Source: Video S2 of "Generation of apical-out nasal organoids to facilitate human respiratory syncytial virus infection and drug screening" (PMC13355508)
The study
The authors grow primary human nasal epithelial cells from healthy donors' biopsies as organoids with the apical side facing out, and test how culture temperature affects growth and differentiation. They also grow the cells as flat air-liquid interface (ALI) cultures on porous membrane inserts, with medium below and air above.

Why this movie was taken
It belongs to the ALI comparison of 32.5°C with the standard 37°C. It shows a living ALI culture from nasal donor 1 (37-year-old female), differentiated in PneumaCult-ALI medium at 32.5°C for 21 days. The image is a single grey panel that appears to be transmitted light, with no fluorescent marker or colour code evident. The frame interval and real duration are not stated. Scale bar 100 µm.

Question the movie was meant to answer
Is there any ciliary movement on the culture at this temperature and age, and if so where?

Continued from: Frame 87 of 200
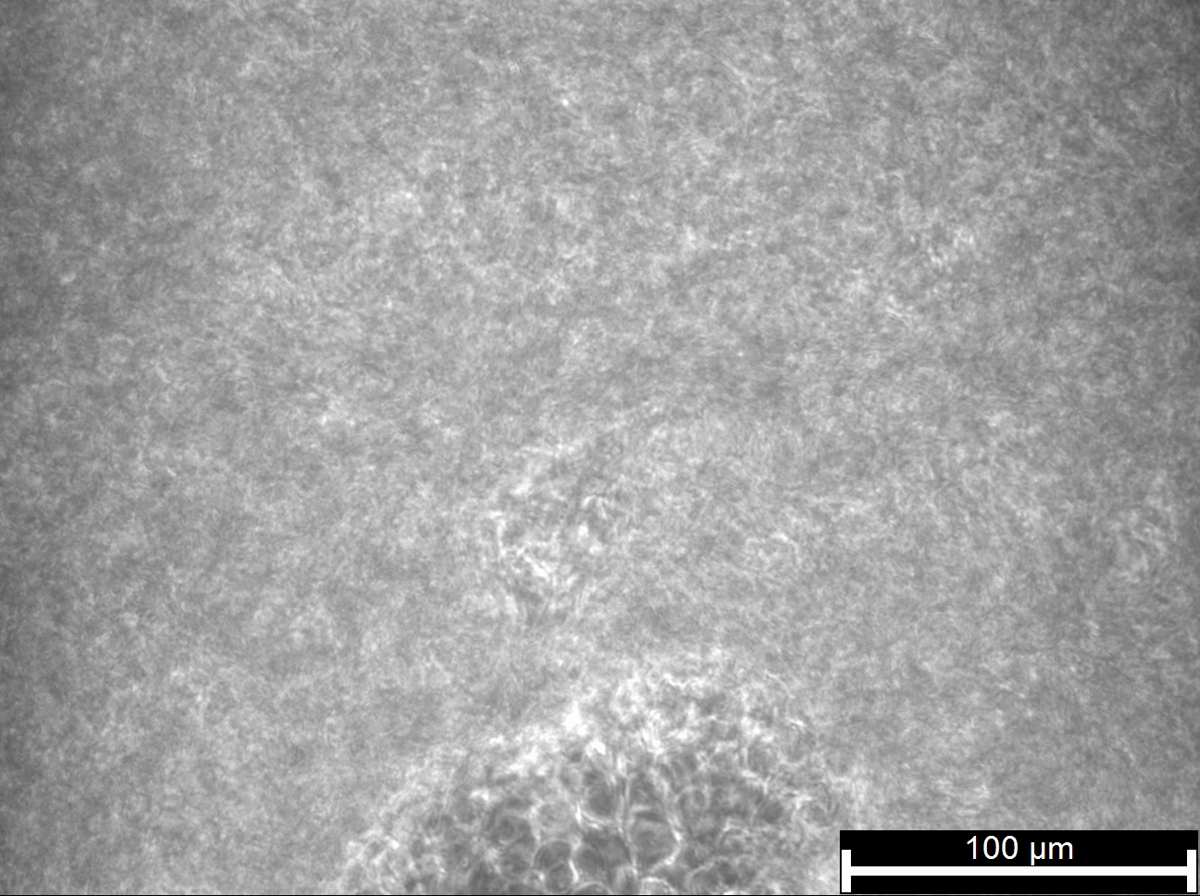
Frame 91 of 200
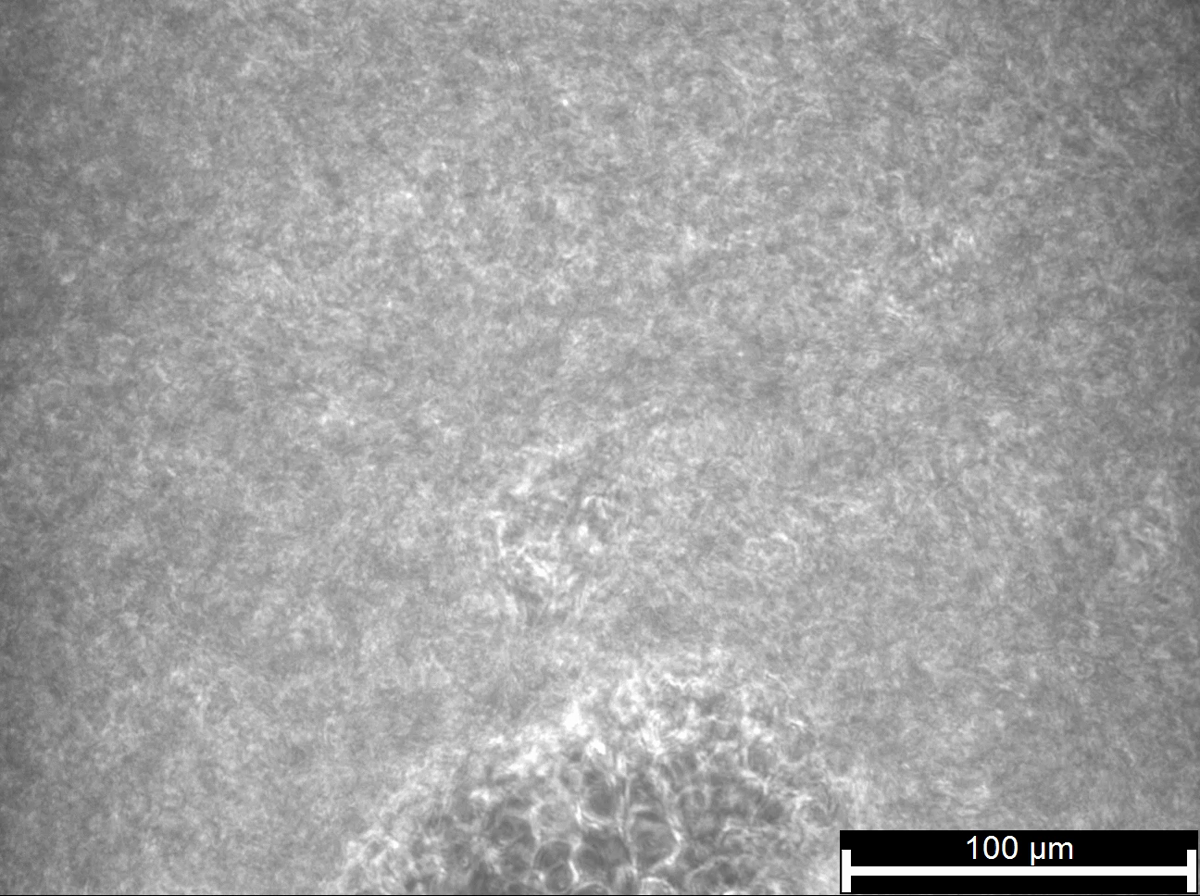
The ring cells pass the crest of their swing near frame 89 and begin to reverse. Although the interval is short, the texture at the ring changes more across it than in any quiet stretch of the sheet of the same size, which supports beating cilia there. The border of the ring holds its place.

Four steps are only about a third of this swing, and contain just two new exposures, so they cannot show a stroke from end to end. The dome cells and rough patch keep their outlines, and no mucus or debris is carried along. Outside the few active spots, cells without mature cilia, idle cilia, and weak or out-of-focus beating all remain possible.

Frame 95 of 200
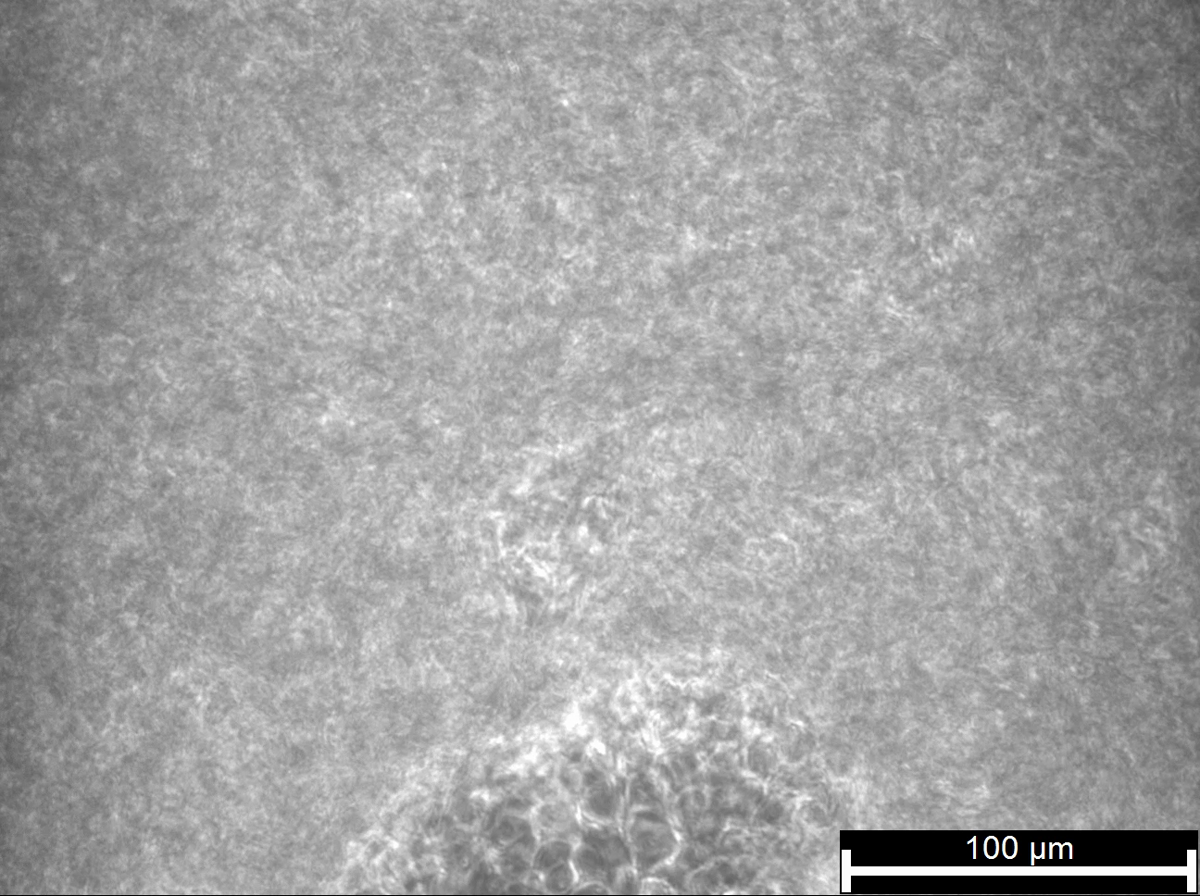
The ring cells swing on from near their crest to about the opposite extreme during these four steps, together with the spot beside them on the dome side. This continues the same slow cycle, with the cilia probably moving between the two halves of their stroke while the cell border stays fixed.

The dome cells and the rough patch keep their outlines, and no mucus or debris is carried across the surface. The large quiet area is not evidence that its cells are unhealthy, since a living epithelium made mostly of secretory and basal cells would also look motionless over so short a time.

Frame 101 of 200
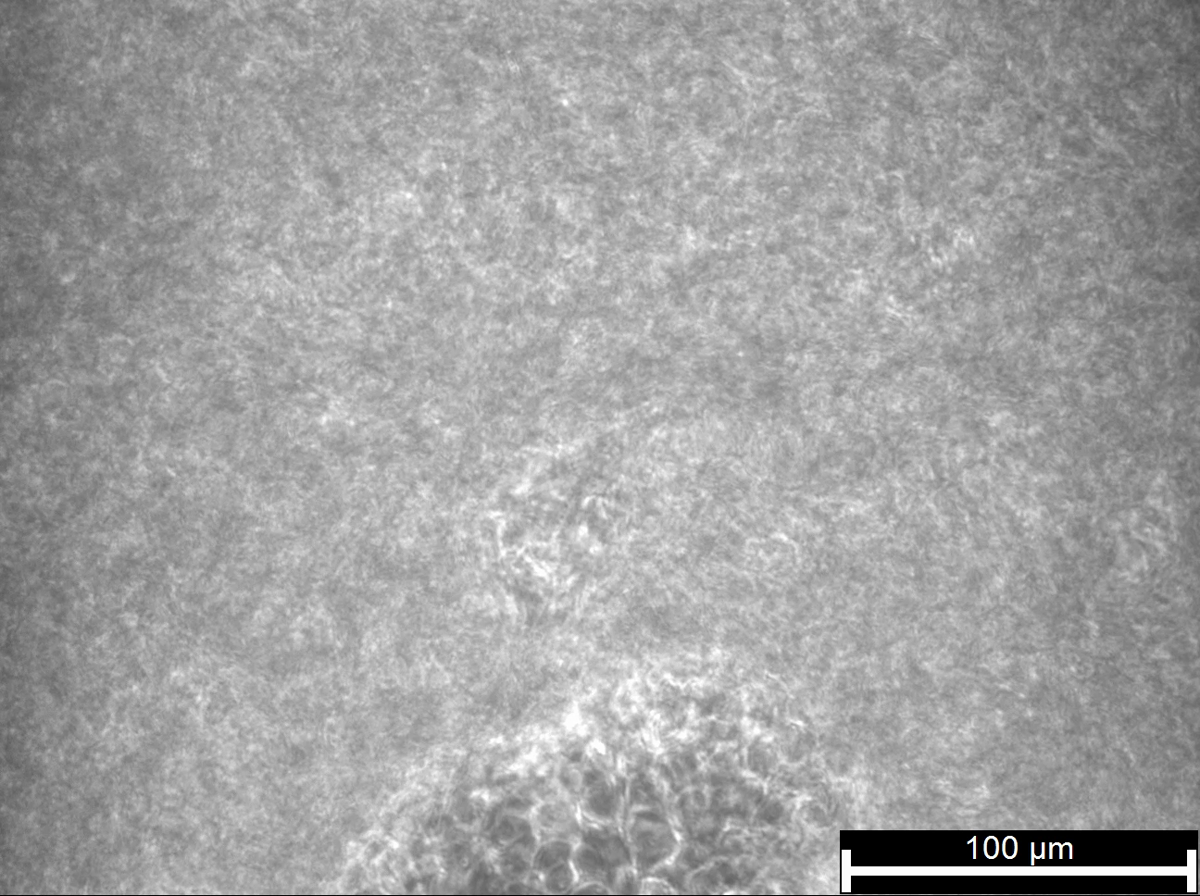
The ring cells swing back from one extreme to the other, cresting at about frame 101, and the spot beside them does the same. These six steps are about half of their cycle, and the ring's texture changes more than any quiet stretch of the sheet, as it should if two opposite phases of a ciliary beat are compared.

Halfway through the movie, about eight such cycles have passed without a pause. Motile cilia in other airway cultures usually beat continuously without needing a stimulus, and these cells behave that way. The dome cells and most of the sheet stay quiet, and no mucus is carried along, so active multiciliated cells appear few in this plane; weak or out-of-focus beating elsewhere cannot be ruled out.

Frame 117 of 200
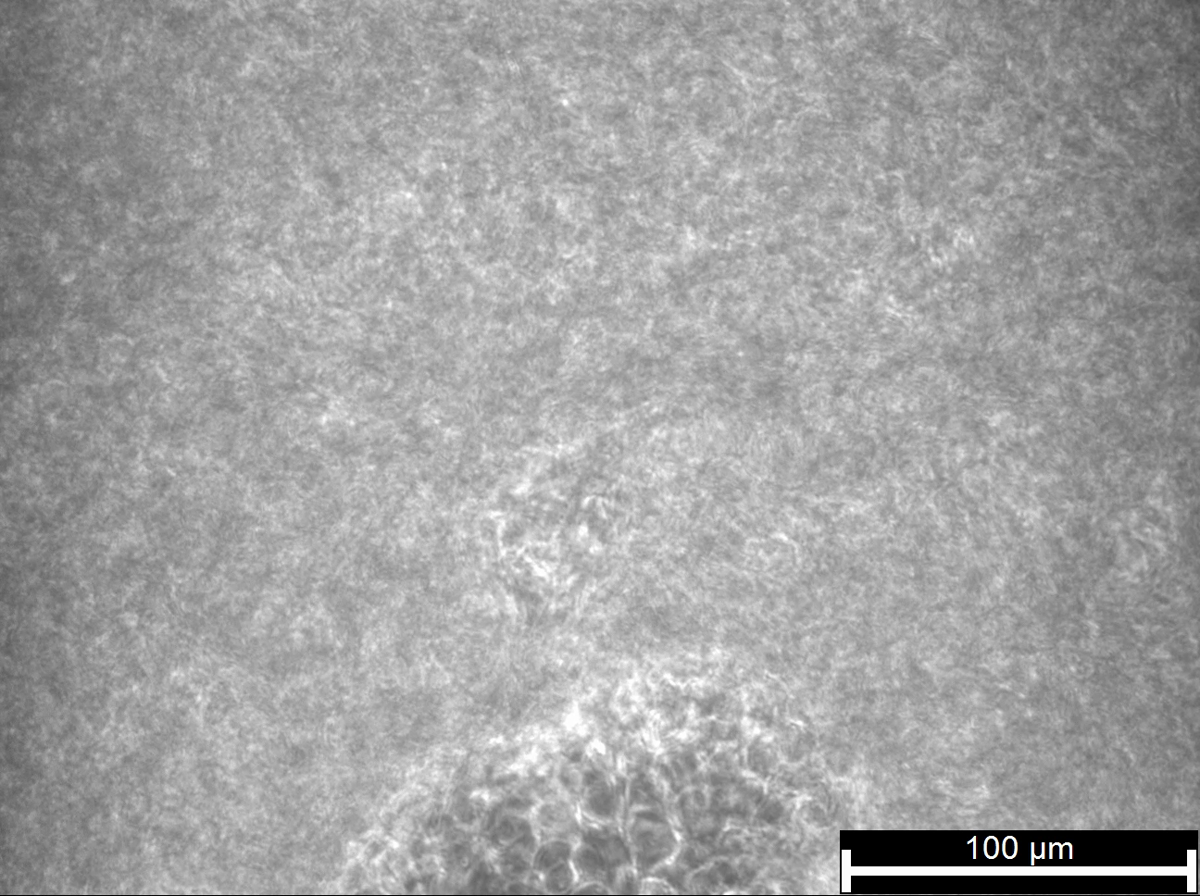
The ring cells continue beating, with one further full swing cresting near frame 113 and the next reversal under way by frame 117. Their period remains about 13 steps, so the apparent coming and going of the ring's fainter rim is a rhythm, most likely cilia sweeping within a fixed cell border.

The two weaker spots away from the dome keep their own, shorter periods of about 11 and 9 steps. Uncoupled rhythms at tens of micrometres apart are what isolated tufts would show, with no continuous ciliated carpet between them to bring them into step. The dome cells keep their outlines, and no mucus or debris is carried across the surface, probably because so few cells beat here. The slow change of contrast within the rough patch goes on without any rhythm.

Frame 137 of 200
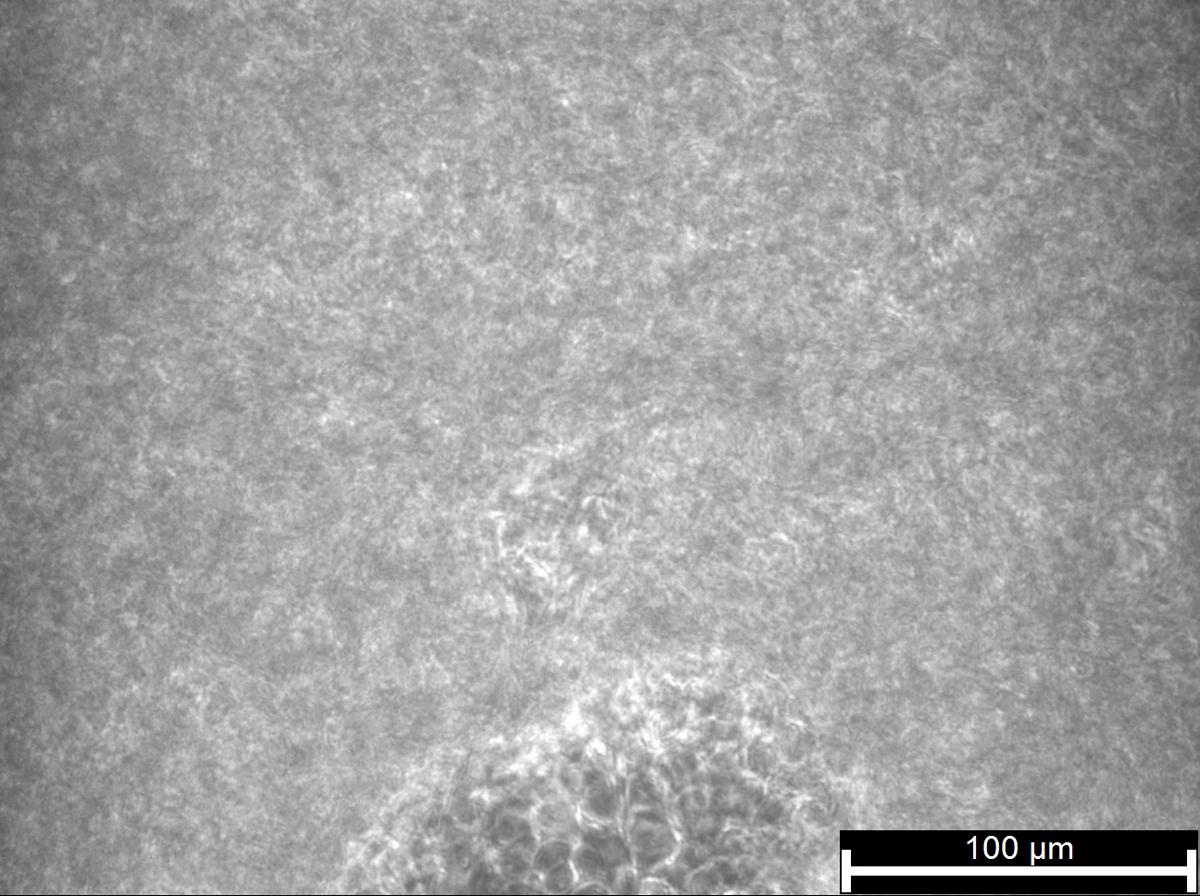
The ring cells pass through about one and a half further swings, cresting near frame 127 and approaching the next crest at frame 137. The bright arc along one side of the rim stays where it is throughout, as the border or raised edge of a cell would, while the fainter texture within and beside it keeps changing in rhythm. A fixed arc and moving cilia can therefore belong to the same cell.

The dome cells keep their outlines and no mucus or debris is carried across the surface. Most of the sheet shows no rhythm in this plane, which is compatible with few mature multiciliated cells but does not exclude idle, weak or out-of-focus cilia.

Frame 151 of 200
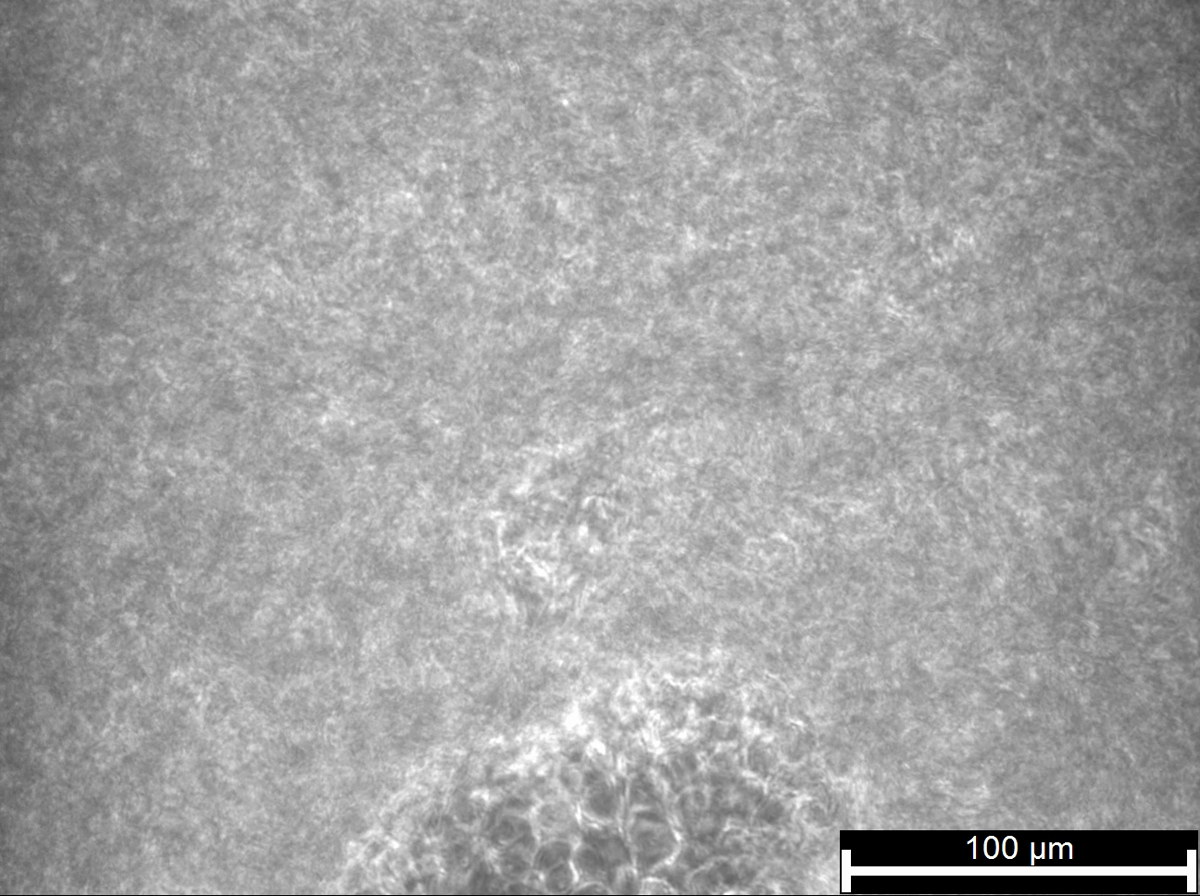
The ring cells complete about one swing in these 14 steps, from a crest near frame 139 almost to the next. Because the interval nearly matches their period, the texture at its two ends looks alike; the movement lies in between.

The rough patch shows no such rhythm. Its bright edges keep their places, but contrast across an inner area about 25 by 21 µm continues to change slowly and irregularly, more than the quiet sheet does. Slowly settling mucus, a shed or rounded cell, or a shifting cell surface is more likely there than an active tuft, though unlabelled contrast cannot decide. The dome cells keep their outlines, and no mucus or debris is carried along.

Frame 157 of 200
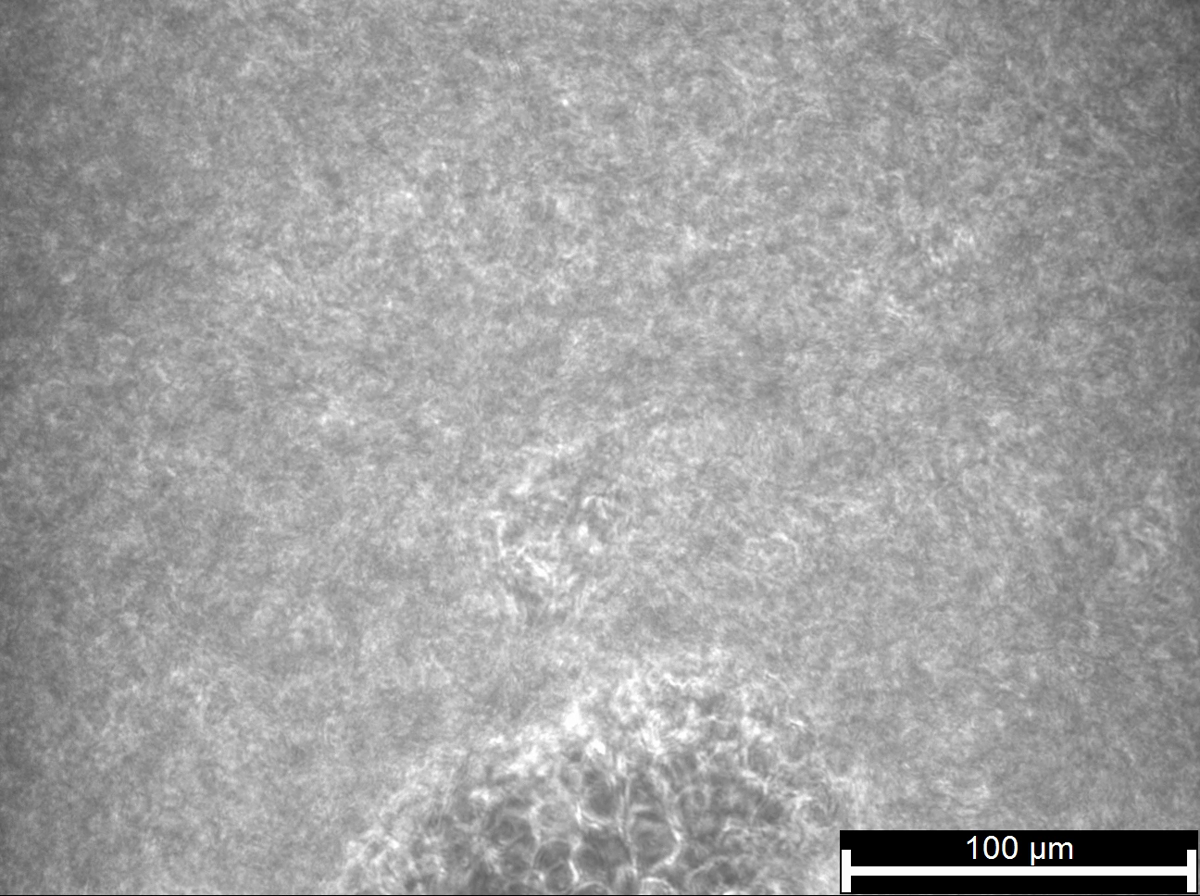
The ring cells pass their crest near frame 153 and reach about the opposite extreme by frame 157. The ring's bright arc keeps its place while the fainter texture inside and beside it reverses, which fits cilia moving within the fixed border of a multiciliated cell. The spot on the dome side reverses with it.

The change over this interval is larger than in any quiet stretch of the sheet, though still so faint that isolated frames hardly show it. The tufts are probably small, short in stroke, or slightly out of focus. The dome cells and the rough patch keep their outlines, no mucus is carried across the surface, and most of the sheet stays quiet.

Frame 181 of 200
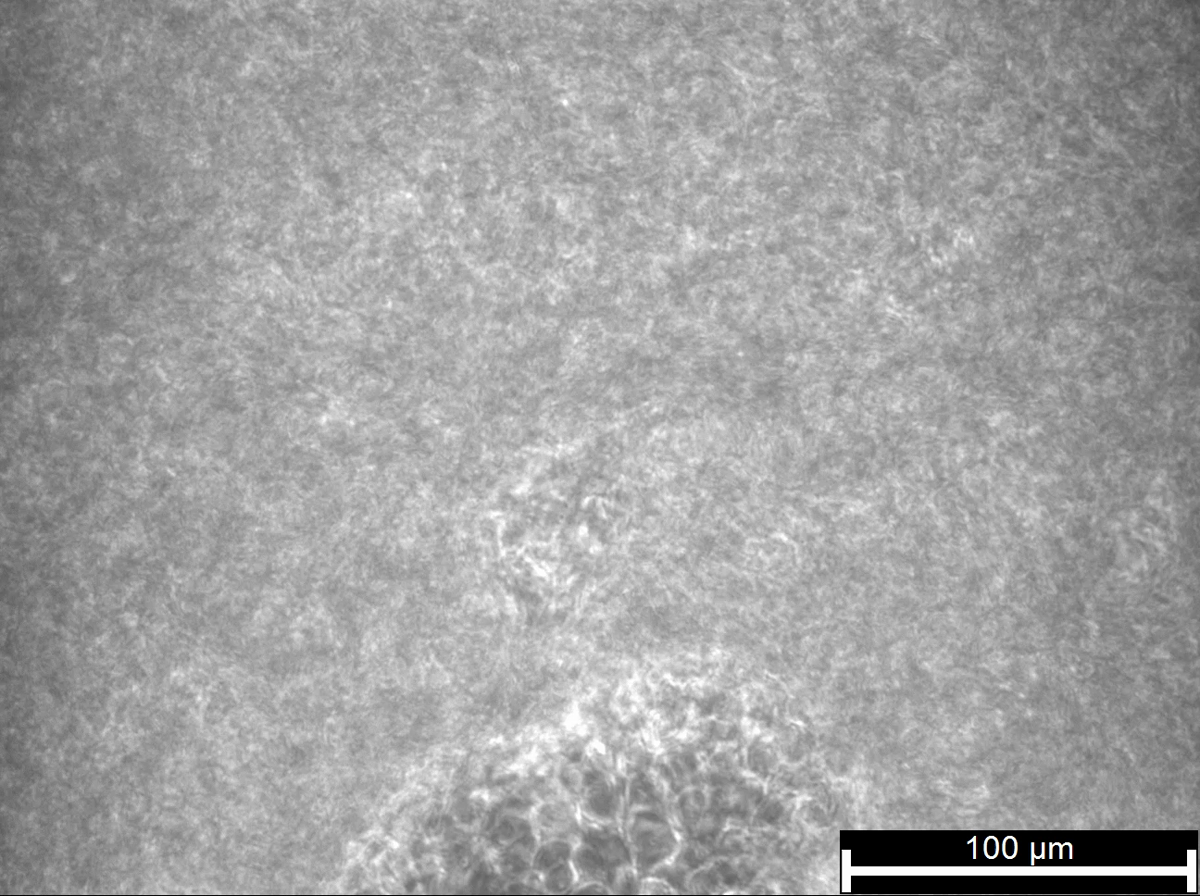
The ring cells make nearly two further swings over these 24 steps, cresting near frames 165 and 177. The faint lines inside and around the ring close into a fuller loop and fade again because they follow this cycle, with the bright arc staying fixed. Beating cilia on one to three multiciliated cells remain the best explanation, since noise or a trapped thread of mucus would not keep the same period for so long by itself; mucus rocked by hidden cilia is still possible.

So few active cells would be unlikely to move mucus visibly, and none moves. The rough patch goes on changing slowly without rhythm. The dome cells keep their outlines, and the rest of the sheet shows no beating in this plane.

